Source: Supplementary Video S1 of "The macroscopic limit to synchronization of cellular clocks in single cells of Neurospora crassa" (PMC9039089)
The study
The authors load conidial cells of the fungus Neurospora crassa into microfluidic devices and record a fluorescent clock reporter for days, in packed populations and in single cells, to study how the clocks of different cells relate to each other.

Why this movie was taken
It is the time-lapse of the "big chamber" device (main chamber 1800 × 1150 × 10 µm), in which about 150,000 cells flow in and are trapped near barriers at the outlet end, making an "artificial tissue". The strain is MFNC9, with mCherry driven by the promoter of clock-controlled gene-2 (ccg-2); grey level shows mCherry fluorescence. Cells had 26 h of light before loading and were imaged in a dark room at 30 °C. Single panel, one image every 30 min for 10 days; the printed clock runs from 0 to 240 h. No scale bar is visible in the two frames checked. Three media were used in such experiments; which one is shown is not stated (probably "media 5", chosen to minimise filaments and cell fusion). Whether brightness was corrected is not stated.

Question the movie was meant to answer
How does the reporter fluorescence of the packed cells behave over ten days, and how do different parts of the chamber compare?

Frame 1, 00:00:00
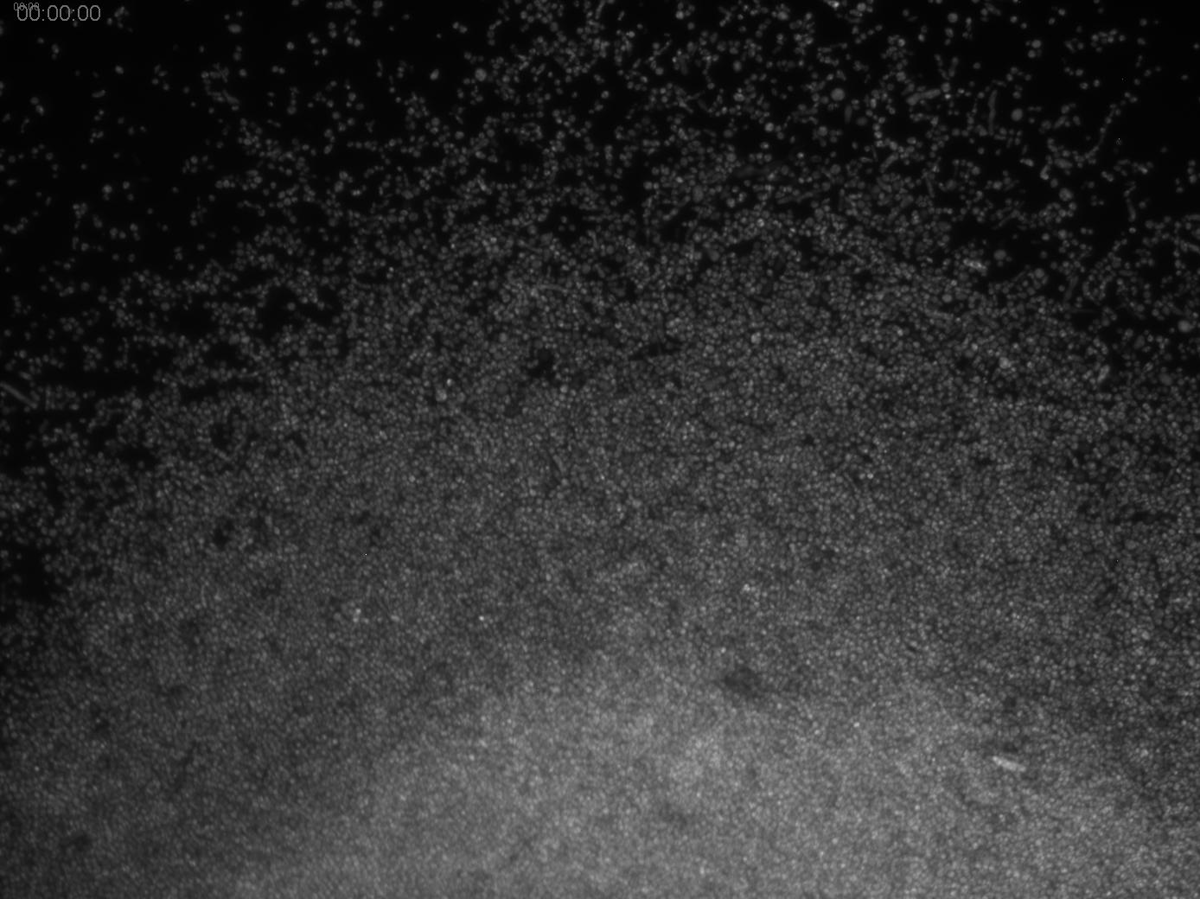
The packed cells are Neurospora conidia, asexual spores, trapped at the barriers as an artificial tissue. Each can run its own clock: in work on this fungus, the White Collar complex (WC-1/WC-2) activates *frq*, and FRQ protein, with its partners FRH and casein kinase 1, shuts that complex down until FRQ is phosphorylated and inactivated, giving a cycle of about 22 h. The clock also drives output genes such as *ccg-2*, which encodes the hydrophobin coating the spores. Here the *ccg-2* promoter makes mCherry, so fluorescence reports clock output, smoothed and delayed by mCherry's maturation and slow loss. The move from 26 h of light into darkness should set the clocks to a similar starting phase; the test is whether they then cycle, and stay together across the chamber, for ten days.

At time zero nearly all cells are separate, round conidia with only a few elongated ones, so little germination has occurred. All visible cells already carry some mCherry, unequally from cell to cell. Conidia are scattered at the loose edge and become confluent toward the brightest end, where individual outlines blur. That gradient probably reflects cells stacked in the 10 µm depth more than stronger expression per cell. One frame cannot reveal phase or synchrony.

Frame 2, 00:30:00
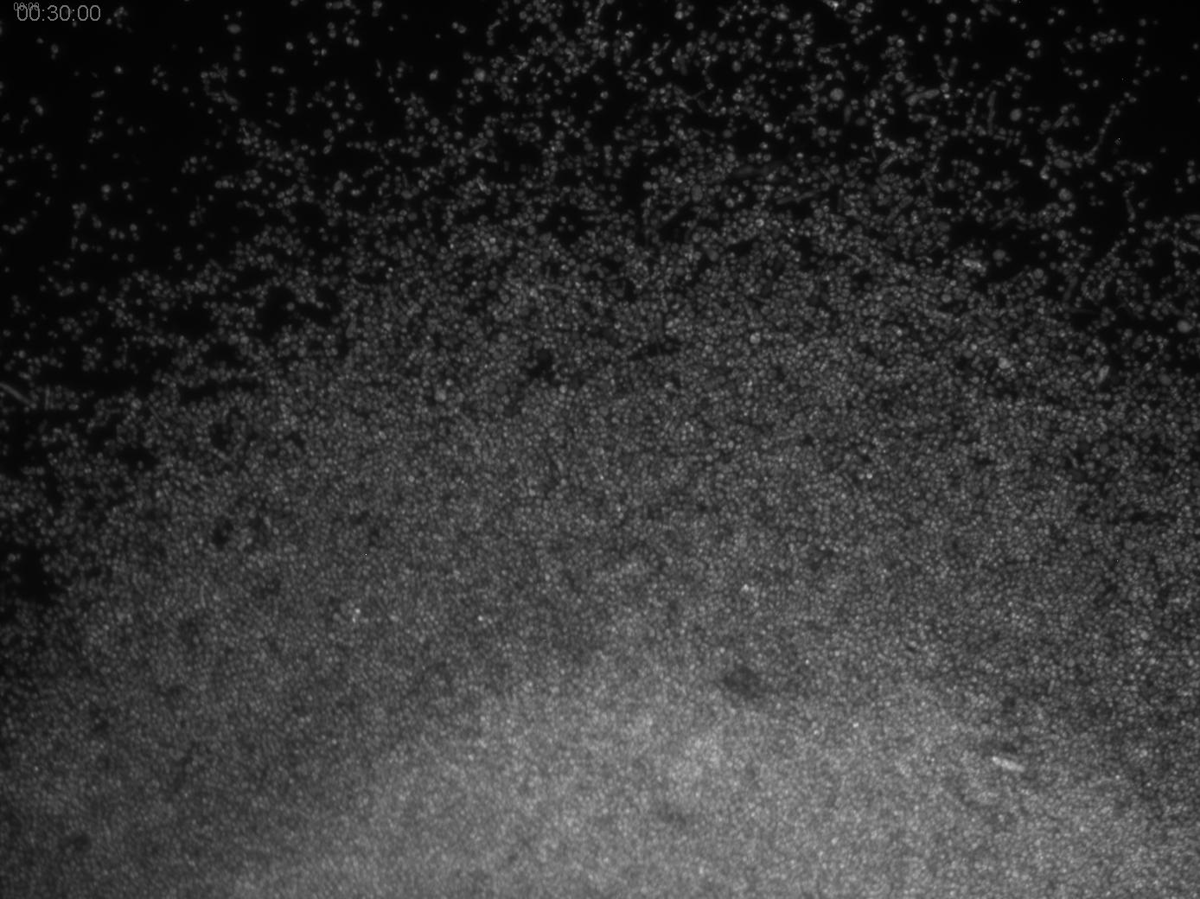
The conidia all look about 9% brighter after this first half hour, in the dense core, the confluent zone and the scattered edge alike, but this is unlikely to be clock output. Thirty minutes is only about 2% of a 22 h cycle, newly made mCherry must still fold and mature, and the pool is large and lost slowly. The space between the scattered cells brightens as well, so the lamp or the optics settling at the start of the run probably raises the reading. The step therefore says nothing about whether *ccg-2* promoter activity is rising or falling, and later changes are safer to judge from after the first few hours.

The trap is holding the cells. The same bright conidia, the same elongated cell and the same dim gap in the dense region keep their places, and the scattered cells at the loose edge largely do too. Later brightness changes here could therefore be followed in much the same cells, as long as they stay put. No new germ tubes are evident, so growth is not yet adding or rearranging fluorescent material.

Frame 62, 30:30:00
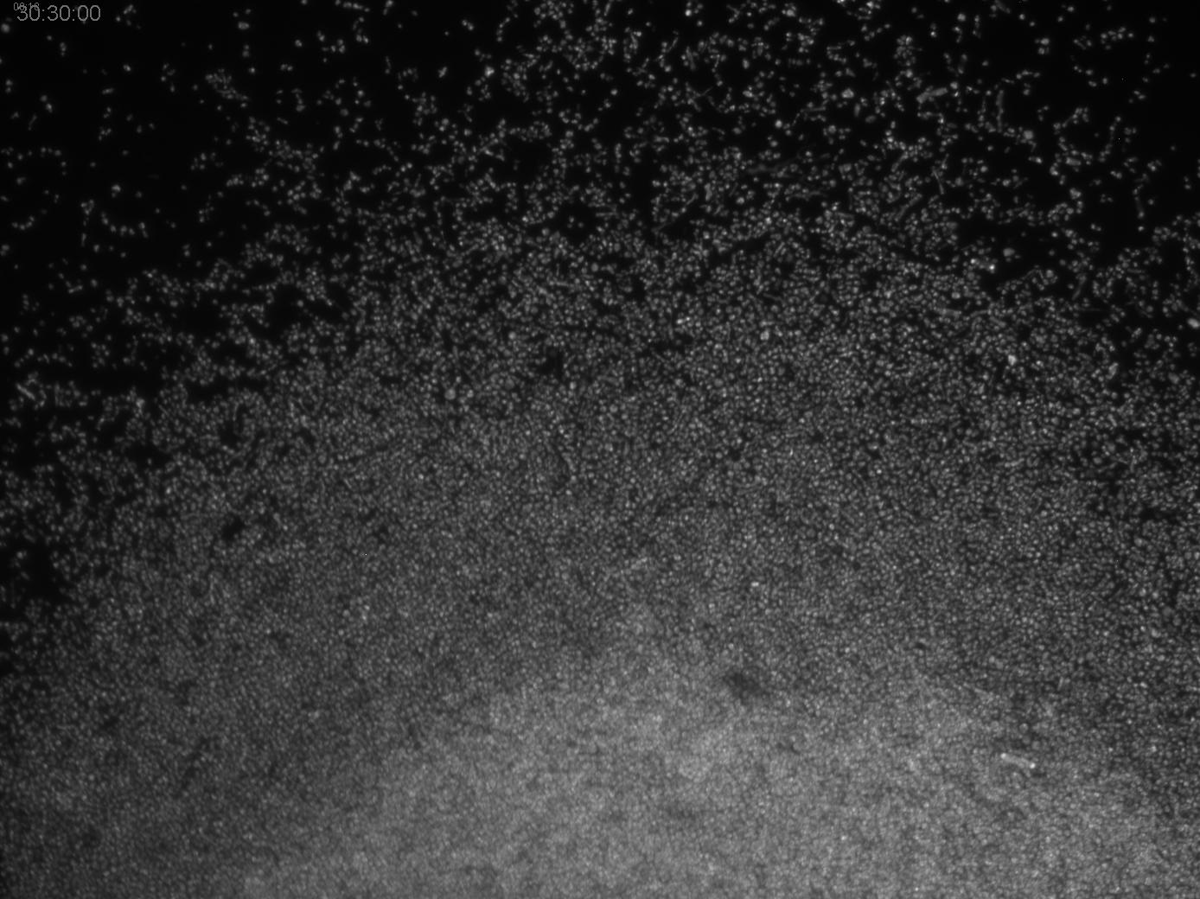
The packed conidia reach a broad, low maximum of mCherry at about 15 h and then lose it together. The confluent zone and the loose edge brighten by roughly 5–7% up to that time, while the core stays nearly level; all then fall, by about 7–10% by 30 h, and they are still falling. A shared maximum followed by a falling phase of *ccg-2* output is one reading, since the move into darkness should have aligned the clocks. Fading of the mCherry pool made during the light period, or photobleaching, could produce the same fall, and one shallow hump does not make a rhythm. Slow mCherry loss would also flatten any cycle.

Individual conidia become crisper and look smaller, mainly between about 6 and 20 h, with darker gaps between them. Because scattered cells and rods sharpen too while the field is still drifting slightly, a focus change is likely, and it may contribute to the early rise; slight shrinkage or settling remains possible. The bulk population stays round and in place, with only a few thin filaments among the loose cells, so germination remains rare and the dense core still outshines the edge.

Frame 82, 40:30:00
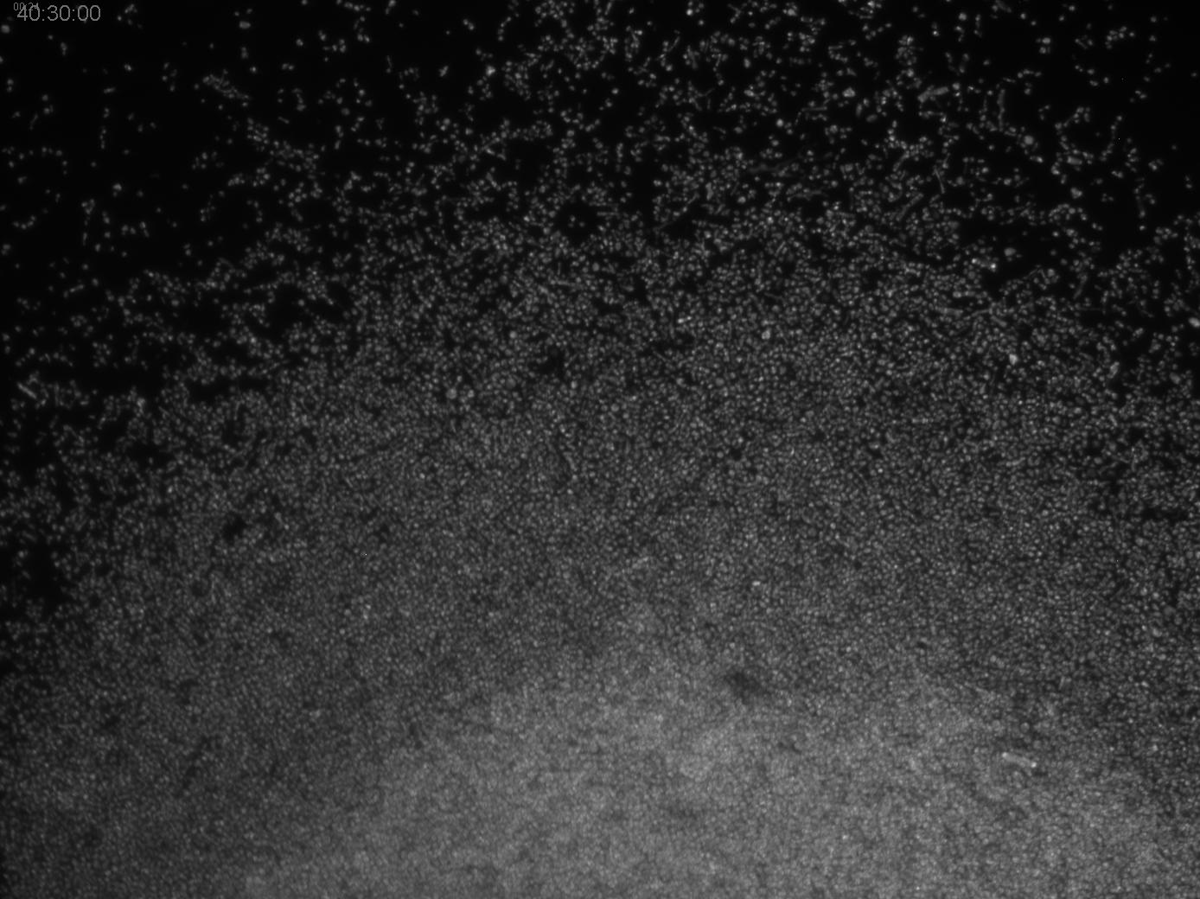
The packed conidia are losing net mCherry, and faster than before: the dense core and the confluent zone around it each dim by about 10% over these 10 hours, roughly 1% per hour against about 0.6% per hour in the previous 15. The cells responsible have not left, because the same gap, elongated cell and individual bright conidia stay in place. Nor is growth visibly diluting the reporter, since the conidia remain round and similar in size, with few filaments. Loss by protein turnover or photobleaching therefore exceeds new synthesis from the *ccg-2* promoter.

The fall has now lasted about 25 hours since the broad maximum near 15 h, longer than one 22 h cycle, without a rise. A reporter with a falling baseline can hide a peak as a mere slowing, so this weakens a strong 22 h rhythm without excluding a weak one. The steepening is not what simple decay of an old pool predicts, which should slow as the pool shrinks; reduced synthesis, possibly a clock trough, or a change in illumination could add to it. All zones fade at a similar relative rate, so there is no sign of a phase wave across the chamber.

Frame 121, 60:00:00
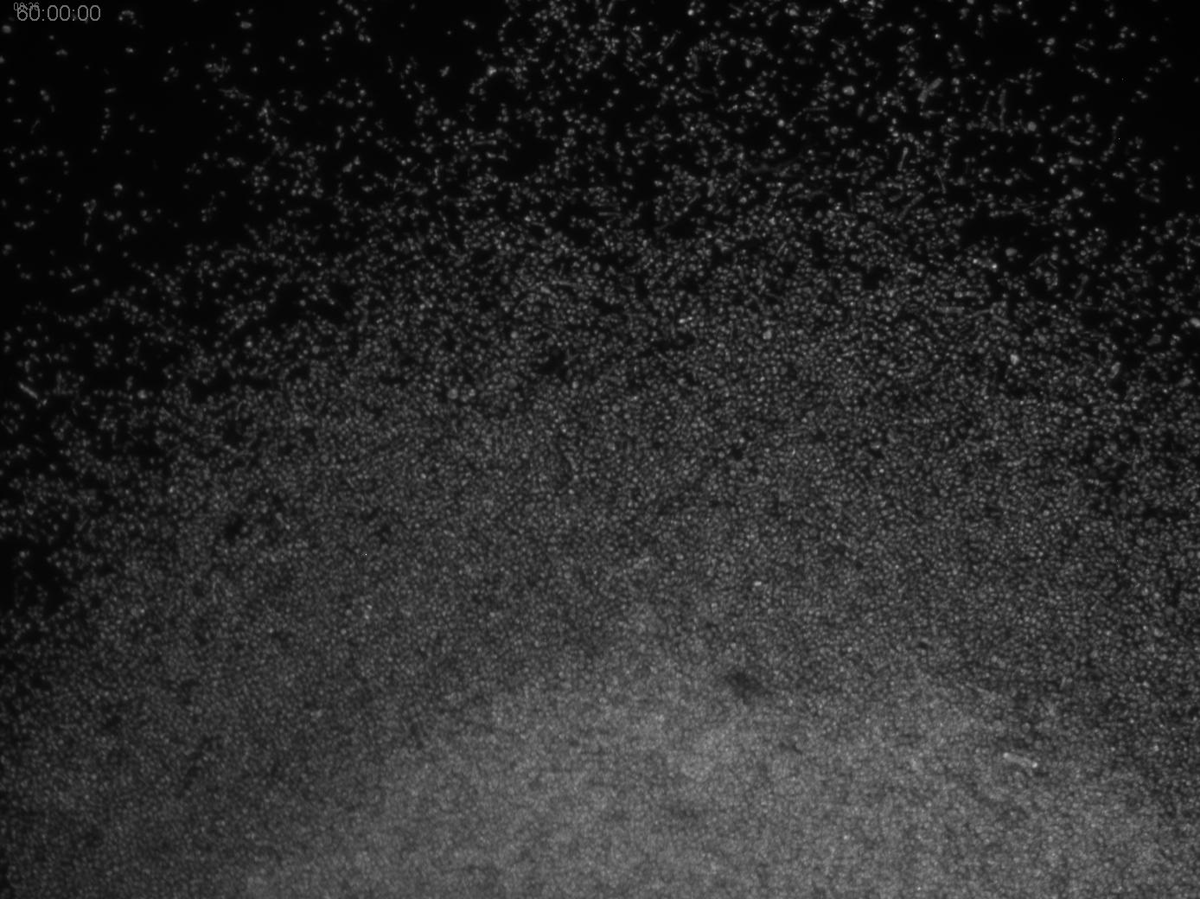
The packed conidia reverse their decline: mCherry reaches a trough near 44 h, rises by about 5% to a peak near 51.5 h, and then falls about 8% by 60 h. The core, confluent zone and edge turn together, with no delay between them, and nearly all followed cells in the confluent zone rise. These cells stay in place, so incoming neighbours do not explain it. A shared increase in *ccg-2* promoter output on a falling baseline would look like this. A change in illumination or chamber conditions would also reach every cell at once, so the cause is not settled; the peak comes about 36 h after the early maximum, not 22 h.

Loose-edge conidia shift and regroup in two episodes, about 45–52 h and again 55–60 h: small clusters break up and some gaps fill or change shape, while the core's dim gap and elongated cell stay put. Medium flow or a small pressure change probably moves cells that lack neighbours to wedge them in place. The first episode overlaps the mCherry rise, so one disturbance of medium, temperature or pressure might lie behind both. Edge brightness can reflect cell traffic, so the dense region is the safer place to read clock output. The conidia stay mostly round, with no obvious spread of filaments.

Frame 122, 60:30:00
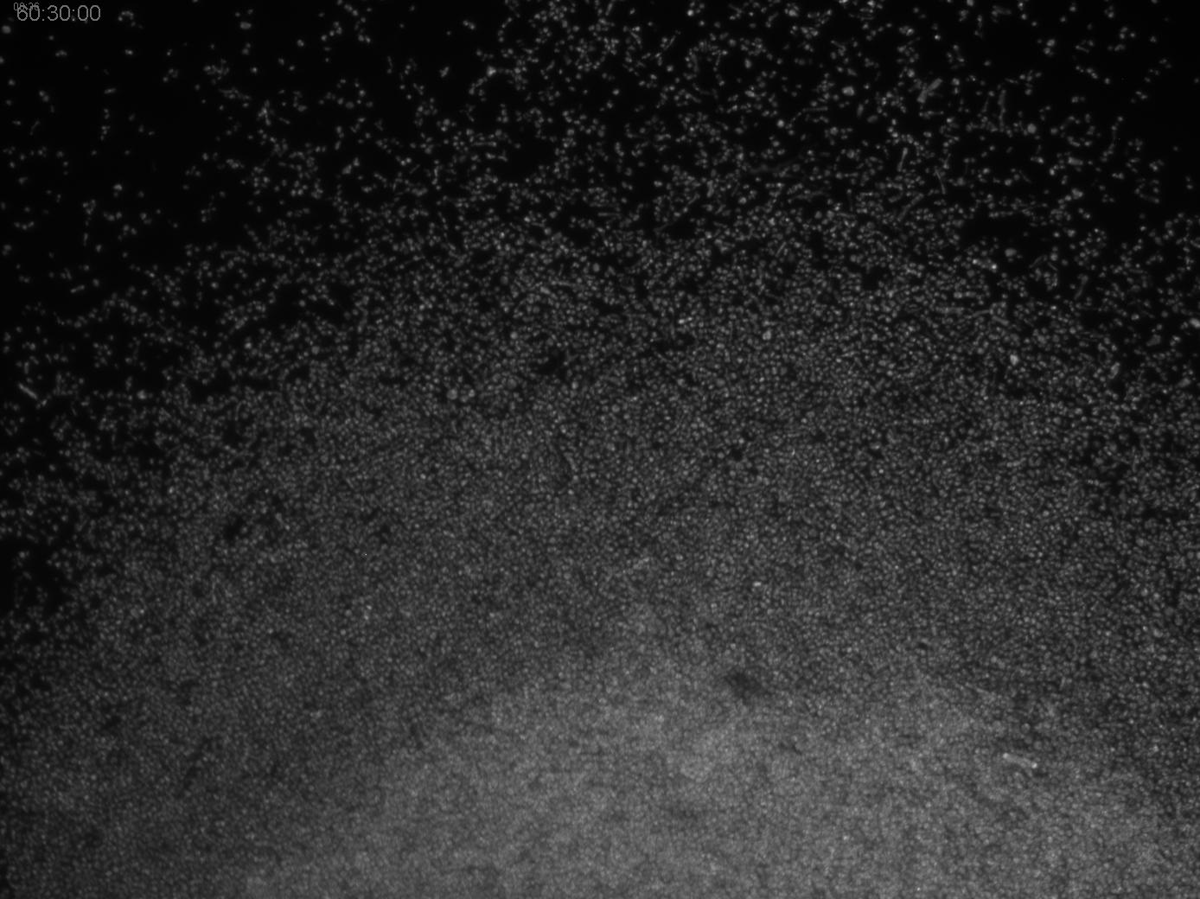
The conidia all drop about 2% in mCherry brightness in this half hour, several times the usual change between frames, and the drop is nearly the same in core, confluent zone and edge. It coincides with a tiny shift of the whole field, so a stage, focus or lamp disturbance is the likely cause. A real fall in *ccg-2* output could not remove so much of a slowly turned-over pool in one step. It sits on top of the shared fall that began near 51.5 h, and it cannot reveal clock phase. It warns that small changes common to every cell need not come from the cells.

The loose-edge conidia keep their clusters and gaps, but those at the sparse flank still creep relative to the core, by roughly a twentieth of a cell width. The earlier regrouping is therefore dying away rather than fully stopped, as expected when cells that are not wedged relax after a flow or pressure disturbance. The cells stay mostly round, with no new filaments evident.

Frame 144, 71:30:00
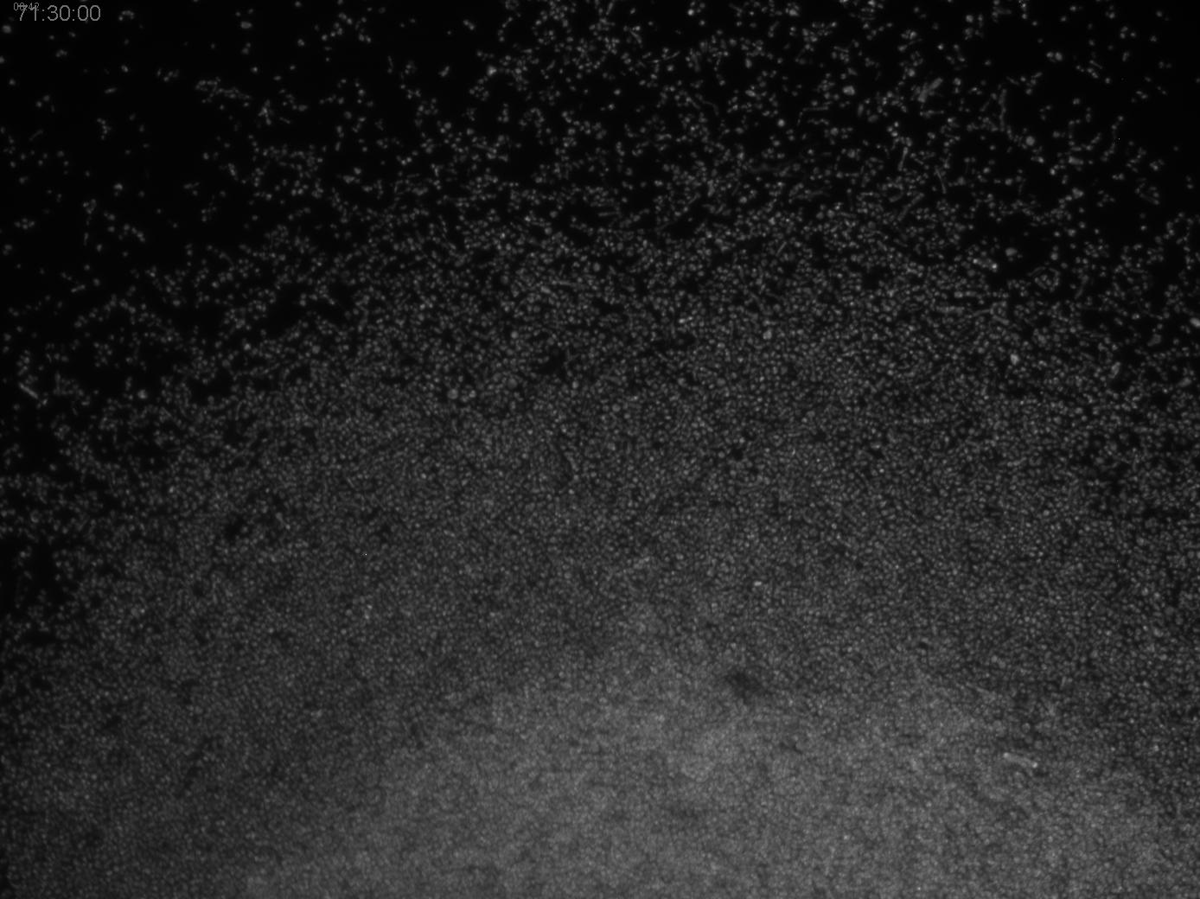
The packed conidia lose about 11–12% of their mCherry over these 11 hours: core, confluent zone and loose edge dim together and steadily, at about 1% per hour, with no rebound. The same cells are still being read, because the dim gap, the elongated cell and individual bright conidia hold their places, and there is no obvious swelling or germination to dilute the reporter.

This continues the fall from the shared peak near 51.5 h, which has now run for 20 hours, about as long as a whole 22 h cycle. That is long for the falling half of a rhythm alone, so a sloping baseline probably contributes. Falling *ccg-2* output, protein turnover and photobleaching all fit, and the test is whether brightness recovers over the next half cycle. Dense and sparser zones dim together, giving no sign of a phase wave.

At the loose edge some clusters have shifted again, mostly in the first hours, probably pushed by medium flow, while the wedged cells stayed put.

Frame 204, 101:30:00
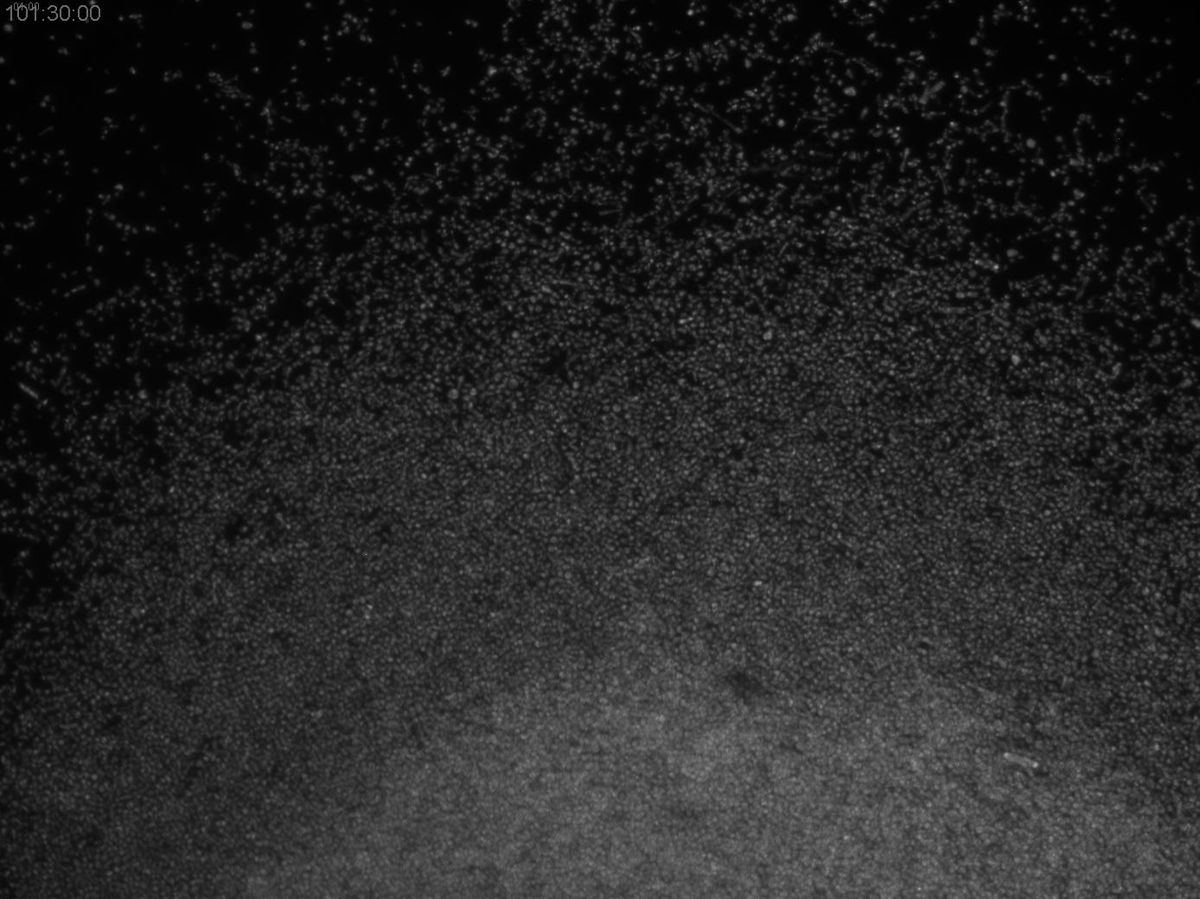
The packed conidia rise and fall twice over these 30 hours while ending at the mCherry level where they began. They reach a trough near 74 h, a small peak near 78 h about 2% higher, a lower trough near 89 h, and then climb about 8% to the end. The level start and finish hides these swings. Core, confluent zone and edge turn within about half an hour of each other, and most followed cells change together, so the swings are shared and no phase difference crosses the chamber. The 78 h peak comes about 26 h after the one near 51.5 h, which is near-daily rather than exactly 22 h. Common cycling of *ccg-2* output would fit; a common drift in illumination, focus or chamber conditions is the main alternative. A rise over 12 hours does mean that bleaching and turnover cannot be the whole story unless the illumination changed.

The loose-edge conidia mostly hold their clusters until about 90 h, then regroup between roughly 91 and 101 h while the wedged core stays put. Brief flow or pressure disturbances explain this better than growth; the cells remain mostly round, with no spread of filaments. The rise again overlaps a disturbance, so a shared physical cause deserves a check.

